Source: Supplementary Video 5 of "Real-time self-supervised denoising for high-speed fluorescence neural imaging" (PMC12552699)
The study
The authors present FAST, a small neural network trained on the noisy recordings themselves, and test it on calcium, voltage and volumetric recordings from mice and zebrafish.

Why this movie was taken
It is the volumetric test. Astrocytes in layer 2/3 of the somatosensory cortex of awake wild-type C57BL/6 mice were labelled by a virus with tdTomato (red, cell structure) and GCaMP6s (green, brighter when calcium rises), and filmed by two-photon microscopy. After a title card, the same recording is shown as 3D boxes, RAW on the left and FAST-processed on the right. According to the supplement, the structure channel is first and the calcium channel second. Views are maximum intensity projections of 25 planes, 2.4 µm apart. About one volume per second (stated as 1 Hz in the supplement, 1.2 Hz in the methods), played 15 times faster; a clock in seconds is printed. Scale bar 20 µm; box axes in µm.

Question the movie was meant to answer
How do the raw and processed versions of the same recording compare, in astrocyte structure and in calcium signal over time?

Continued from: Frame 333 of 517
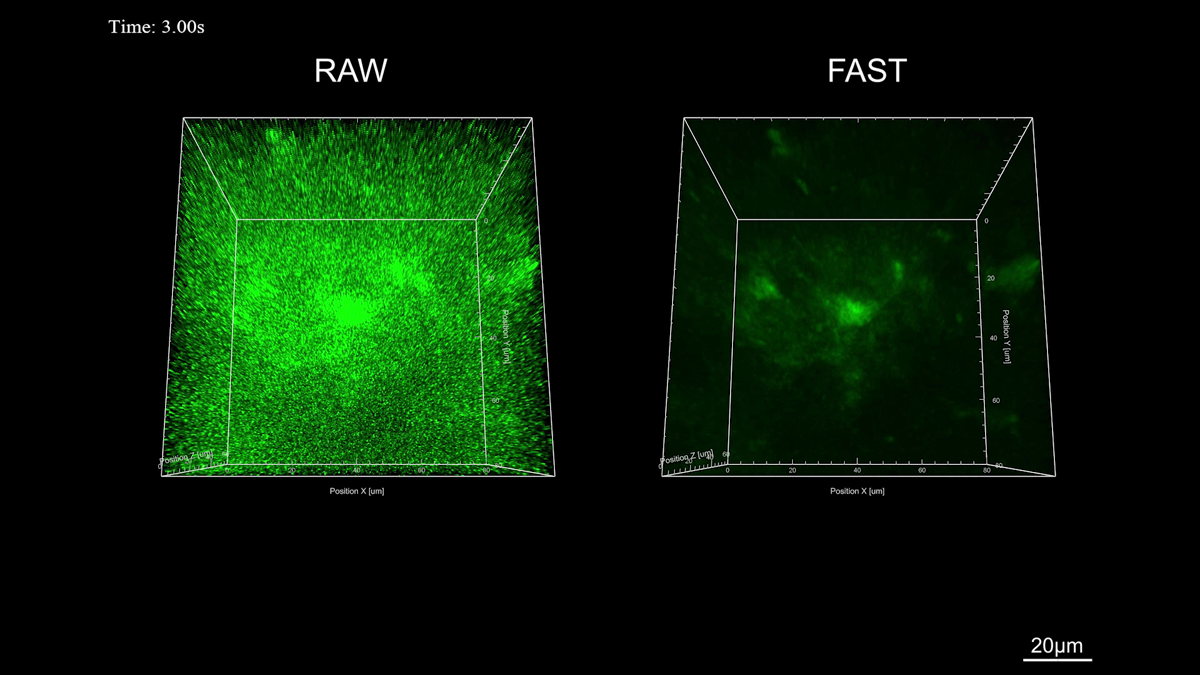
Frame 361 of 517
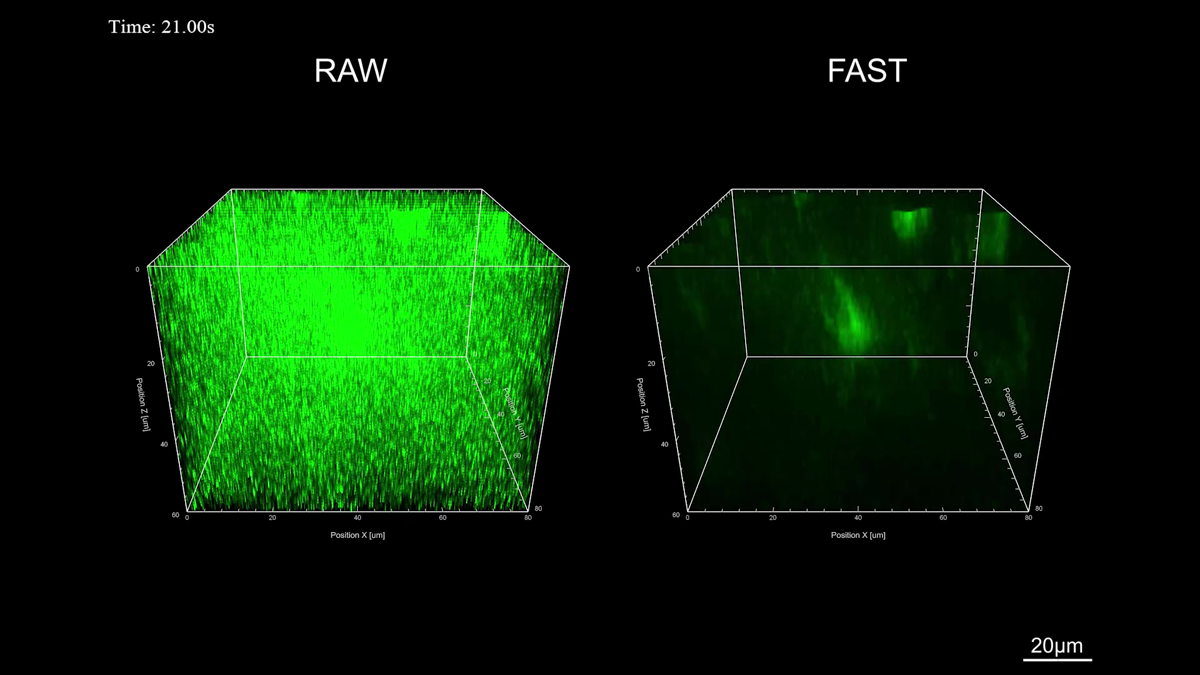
The astrocyte has moved from a cell-wide calcium rise to brief local ones. As the spongework goes on dimming, a process patch about 25–30 µm from the soma brightens sharply at 5–6 s, stays bright to 10 s and has largely faded by 12 s. The soma stays level while the patch surges, so calcium apparently stayed local. A small IP3-driven release or calcium entry across the membrane could do this, with buffering and pumps limiting its spread; the patch might also belong to a neighbour.

At 18 s a separate spot brightens in FAST; it peaks at about 20 s and is already dimmer at 21 s. Its flat edge suggests the volume's shallow face cuts it off, so its parent cell is unclear. The steady neighbour at the edge argues against a viewpoint effect.

RAW confirms both events, but shows the second clearly only from 19 s, one volume after FAST. Its late overall brightening follows the tilt and is absent in FAST, so it is not renewed cell-wide calcium.

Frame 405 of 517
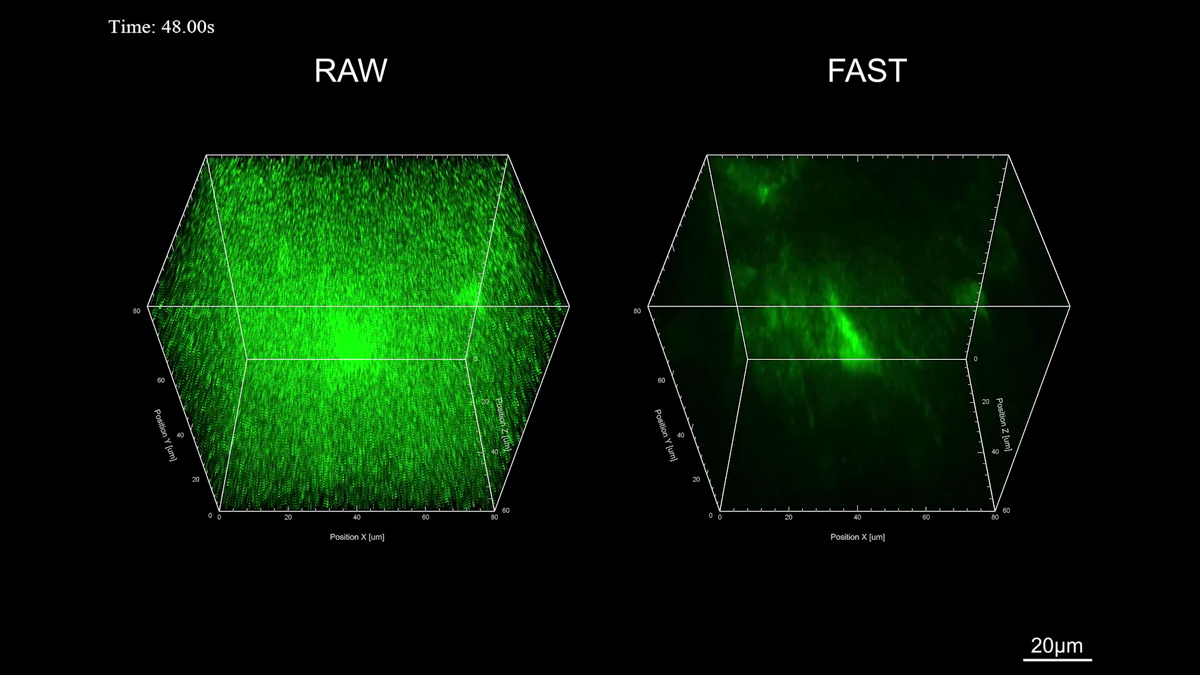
The astrocyte shows only small local events for about 25 s, then GCaMP6s brightens again across much of the cell by 48 s. The flat-edged patch fades by about 24 s, so that calcium rise was brief. A smaller spot near the same site is bright at 35 s and gone by 39 s, possibly the same processes reactivating.

From 44 s a compact process patch brightens, is strongest at 45–46 s and has faded by 47–48 s, with the soma unchanged. RAW shows it too, so it is a real local event. At 48 s the soma and an adjoining branch then brighten together in FAST, with spongework beside them and a patch near the volume's far corner that probably belongs to another astrocyte. The edge neighbour does not brighten, so tilt or gain explains this poorly and calcium probably rose. The earlier patch may be unrelated, or an early response to a shared input such as noradrenaline.

RAW keeps the soma and edge neighbour visible but does not yet show the new rise or the corner patch, so at 48 s these rest on FAST alone.

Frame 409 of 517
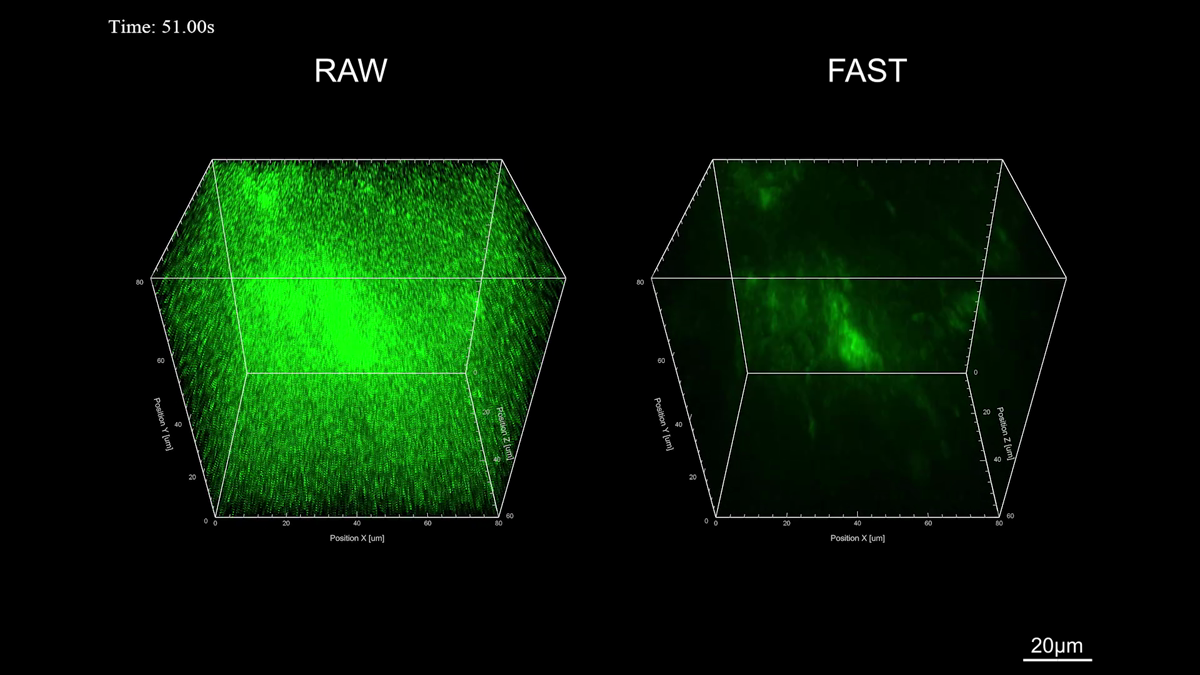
The astrocyte goes through a brief cell-wide calcium rise. In RAW, GCaMP6s jumps within one volume at 49 s, flooding the soma, branches and spongework, and the corner patch, probably another astrocyte, brightens in the same step. By 51 s both have fallen sharply, leaving the soma, the adjoining branch and process patches brightest. The near-simultaneous rise fits a shared input, such as noradrenaline with arousal, driving IP3 release in both cells, but no behaviour is shown. So fast a rise and fall could also include brain motion or a brightness change: RAW also brightens beyond the territory, where FAST stays flat, and RAW's saturation hides the true size.

RAW therefore confirms the main rise and the corner patch. FAST, however, shows them already at 48 s, holds them nearly level through 50 s and dims modestly by 51 s. It probably blends neighbouring volumes, spreading the event in time and flattening its peak, so its onset times are not reliable to better than about a second.

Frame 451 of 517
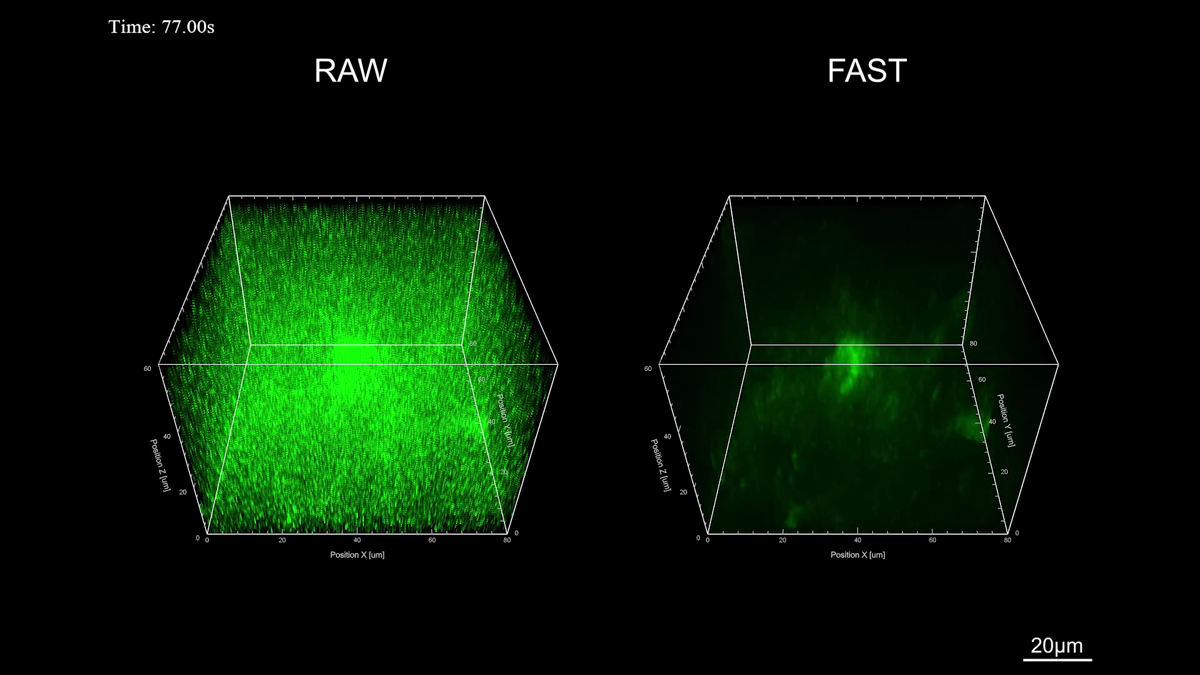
The astrocyte recovers from its cell-wide calcium rise, then shows one local event and later a weak, widespread one. By 55 s GCaMP6s has dimmed across the spongework and process patches, and the corner patch has faded, leaving mainly the soma; probably SERCA pumps and export are clearing the calcium. From 58 to 61 s a compact patch roughly 12 µm from the soma, on the side opposite the edge neighbour, is bright, and it is gone by 62 s. The soma shows no comparable surge, so this looks like local IP3-driven release or calcium entry, showing that a process can reactivate within about 10 s of a cell-wide rise. RAW and FAST agree on it.

Between 73 and 75 s, GCaMP6s rises across the spongework by about 40% in FAST, while the soma gains only about 10%; it partly falls again by 77 s. New process streaks appear with each new volume, and the edge neighbour brightens briefly too, so tilt explains only part of this. RAW flares in step at 75 s, but beyond the territory as well, so a brightness change may contribute. In other cortical astrocytes, activity spreads to the soma and whole cell only when more than about 23% of the arbour is active (PMC11649242); this rise may have stayed below that.

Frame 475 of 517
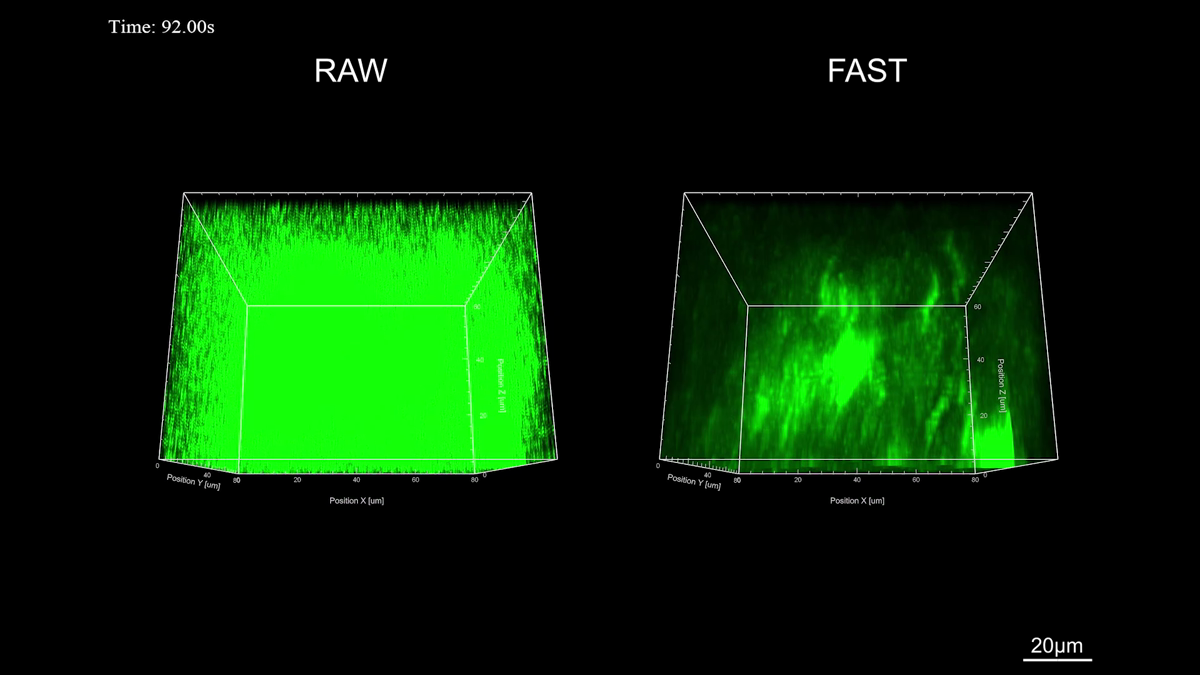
The astrocyte stays quiet apart from one small local event, then enters what looks like another cell-wide calcium rise. At 82 s, RAW shows a process patch about 20 µm from the soma that is not evident at 80 or 85 s. FAST shows only a faint streak there, more spread in time, so it probably dilutes brief local events.

Between 90 and 92 s, GCaMP6s surges in the soma, branches and spongework, including processes near that patch. The edge neighbour, little changed in the earlier cell-wide rises, now brightens strongly too. A shared input such as noradrenaline could drive IP3 release in both cells, and would mean that neighbour was at low calcium before rather than lacking indicator. But brightening this abrupt and this widespread could also include brain motion or a change in light or display gain.

FAST shows most of the surge by 91 s, RAW only at 92 s, when it saturates. RAW confirms a sharp increase but not which cells rose; FAST's spatial detail is unverified here.

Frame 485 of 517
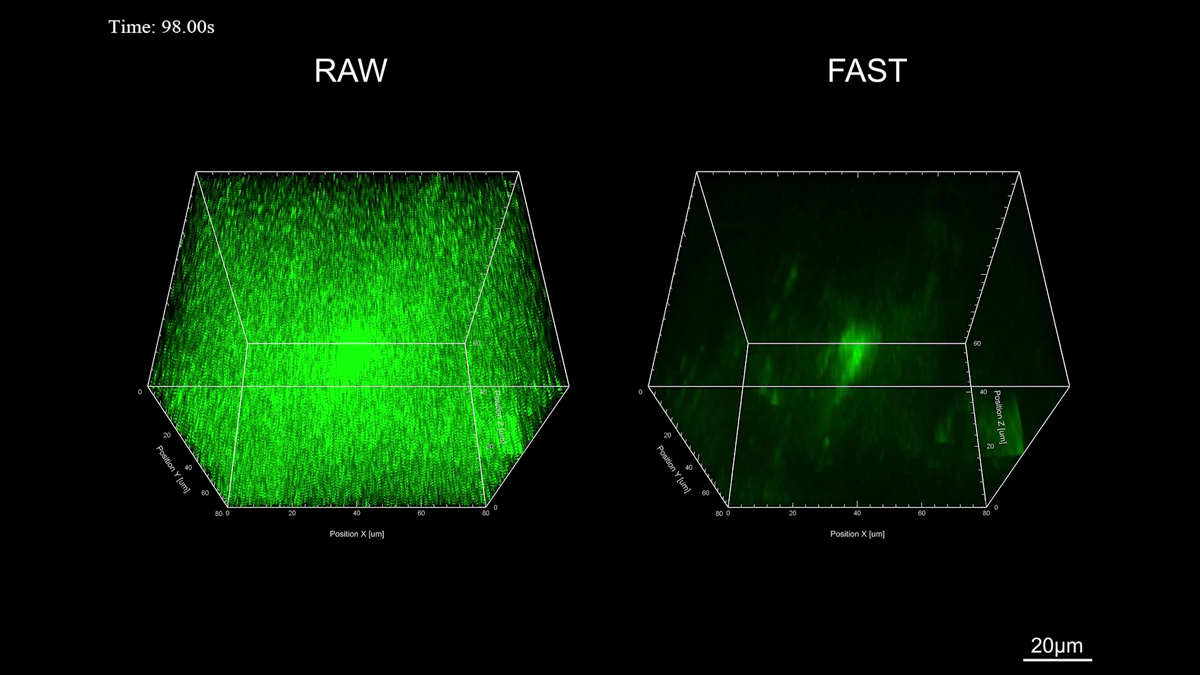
The astrocyte peaks in its cell-wide calcium rise and then recovers within about 5 s. From 92 to 94 s, GCaMP6s brightens further in the soma and the processes beside it, while a process streak on the side toward the edge neighbour is already fading. A change in light or gain would not move cell parts in opposite directions, so at least part of this is real calcium, probably IP3-driven release reaching different processes at different times.

From 95 s the astrocyte and edge neighbour both dim steeply. The spongework opposite the neighbour fades last, leaving mainly the soma by 97 s, as SERCA pumps and export probably clear calcium. About nine-tenths of the spongework's rise is gone 3 s after 94 s. Cortical astrocytes elsewhere take about 4–5 s to decay (PMC11649242), so clearance could explain most of the fall, although brain motion or a brightness change may still contribute.

RAW confirms the fall as its saturation recedes from 95 s, but not the order. Its sudden change to a dotted veil at 98 s, with little change in FAST, is probably a viewpoint effect.

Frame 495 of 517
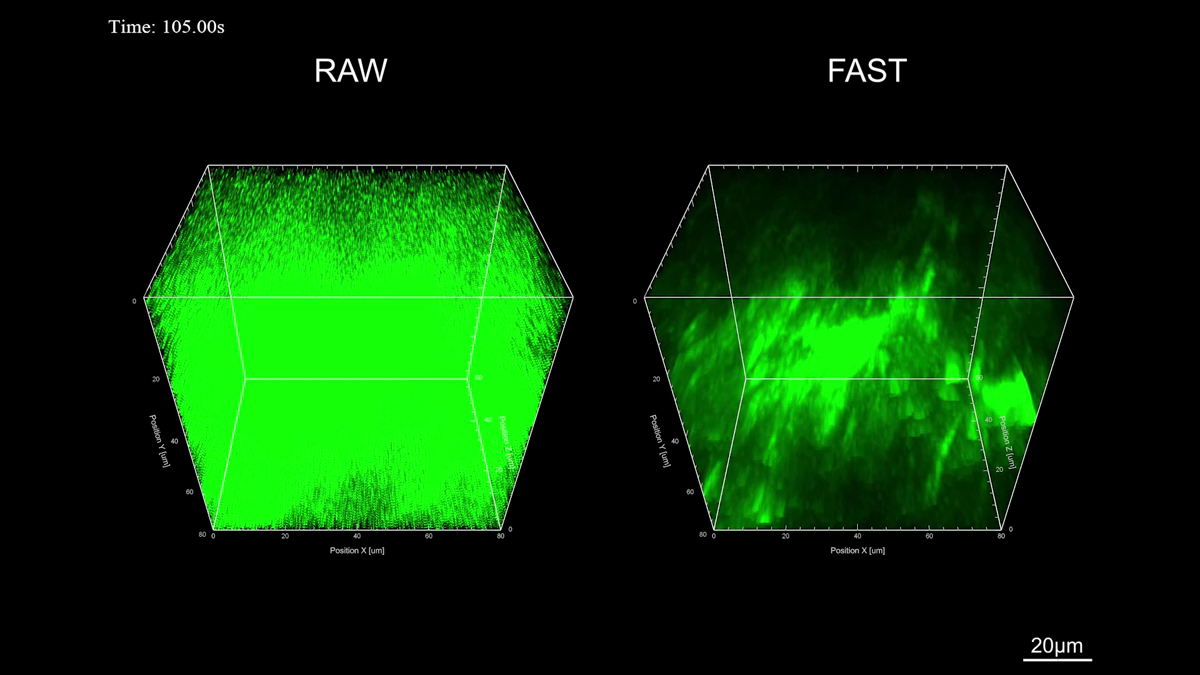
The astrocyte rests for only a few seconds, then enters another apparent cell-wide calcium rise, starting about 12 s after the last began. GCaMP6s is largely confined to the soma through 101 s. At 102 s spongework streaks brighten faintly in FAST, and by 103 s the signal surges in the soma, branches, spongework and edge neighbour, peaking at 104–105 s. Between 104 and 105 s the spongework opposite that neighbour holds its level while the outer part of a branch and a streak near the neighbour dim, so a gain change alone does not explain the pattern. A shared input such as noradrenaline could drive IP3 release again. In other work, astrocytes answer a second run within 30 s much more weakly, as stores and IP3 receptors recover (PMC10278990). This repeat looks no weaker, although display saturation prevents a true comparison. Brain motion could contribute, since the rise is very abrupt.

RAW brightens moderately at 103 s and saturates at 104 s. It supports the rise, but shows no clear neighbour surge at 103 s; FAST probably again blends in the next volume, making its onset and order uncertain.

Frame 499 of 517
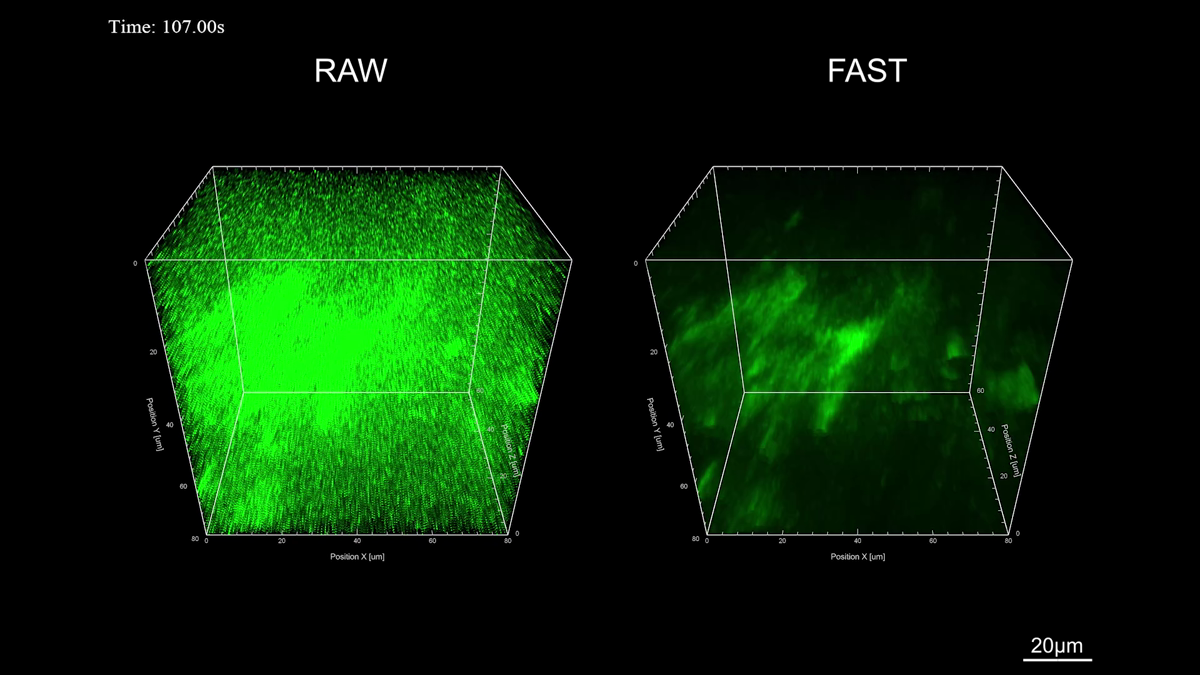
The astrocyte comes down from its latest cell-wide calcium rise within about 2 s, and its parts recover unevenly. Between 105 and 106 s, GCaMP6s drops abruptly in the edge neighbour and in the branch and streaks on that side. The soma and the spongework opposite fade less, and by 107 s they remain brightest. The neighbour, brighter than that spongework at 105 s, is now dimmer, which uniform dimming cannot explain. SERCA pumps and export are probably clearing calcium faster in some processes, or release is lasting longer in others. About 70% of the spongework's rise is gone in those 2 s, not far from the 4–5 s full decays seen in other cortical astrocytes (PMC11649242). Clearance could therefore explain much of the fall, but brain motion may have added to the peak, especially in a neighbour cut by the volume's boundary.

RAW falls in the same steps, with each new volume rather than with the tilt. As its saturation recedes, it clears first toward the neighbour and leaves the opposite side glowing, so it supports FAST's pattern of recovery, though not its finer processes.

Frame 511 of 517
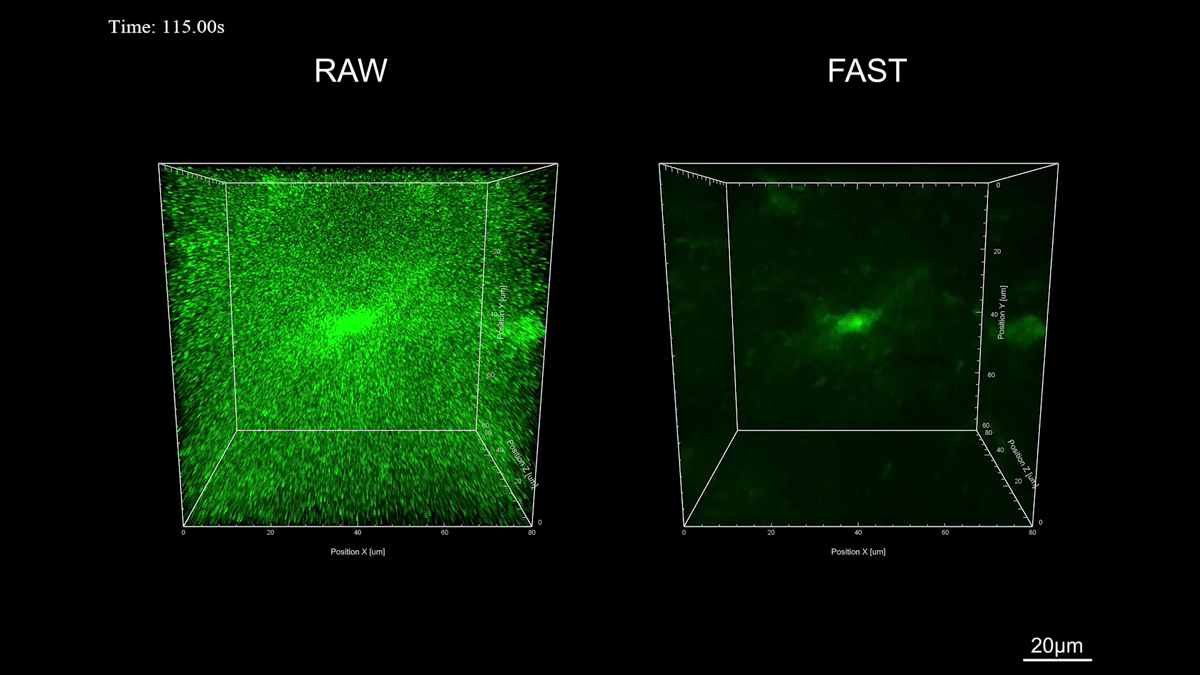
The astrocyte finishes recovering from its cell-wide calcium rise and returns to rest. GCaMP6s drops across the spongework between 107 and 108 s, but a patch on the side opposite the edge neighbour outlasts its surroundings and fades by 110 s, leaving mainly the soma. RAW resolves that patch separately from the soma at 108 s, so the uneven recovery is not created by FAST. Calcium release probably lasted longer there, or pumps cleared it more slowly. Those process regions glowed at clock zero but are nearly dark at rest, so their early brightness was mostly calcium, not uneven indicator.

At 110 s, RAW shows a compact bright spot just beside the edge neighbour, faint by 111 s and gone by 112 s. This is probably a brief local event in a process of uncertain ownership. FAST shows only a weak streak, again suggesting it dilutes single-volume events.

From 112 to 115 s no new activity appears; the soma's changing outline follows the tilt.

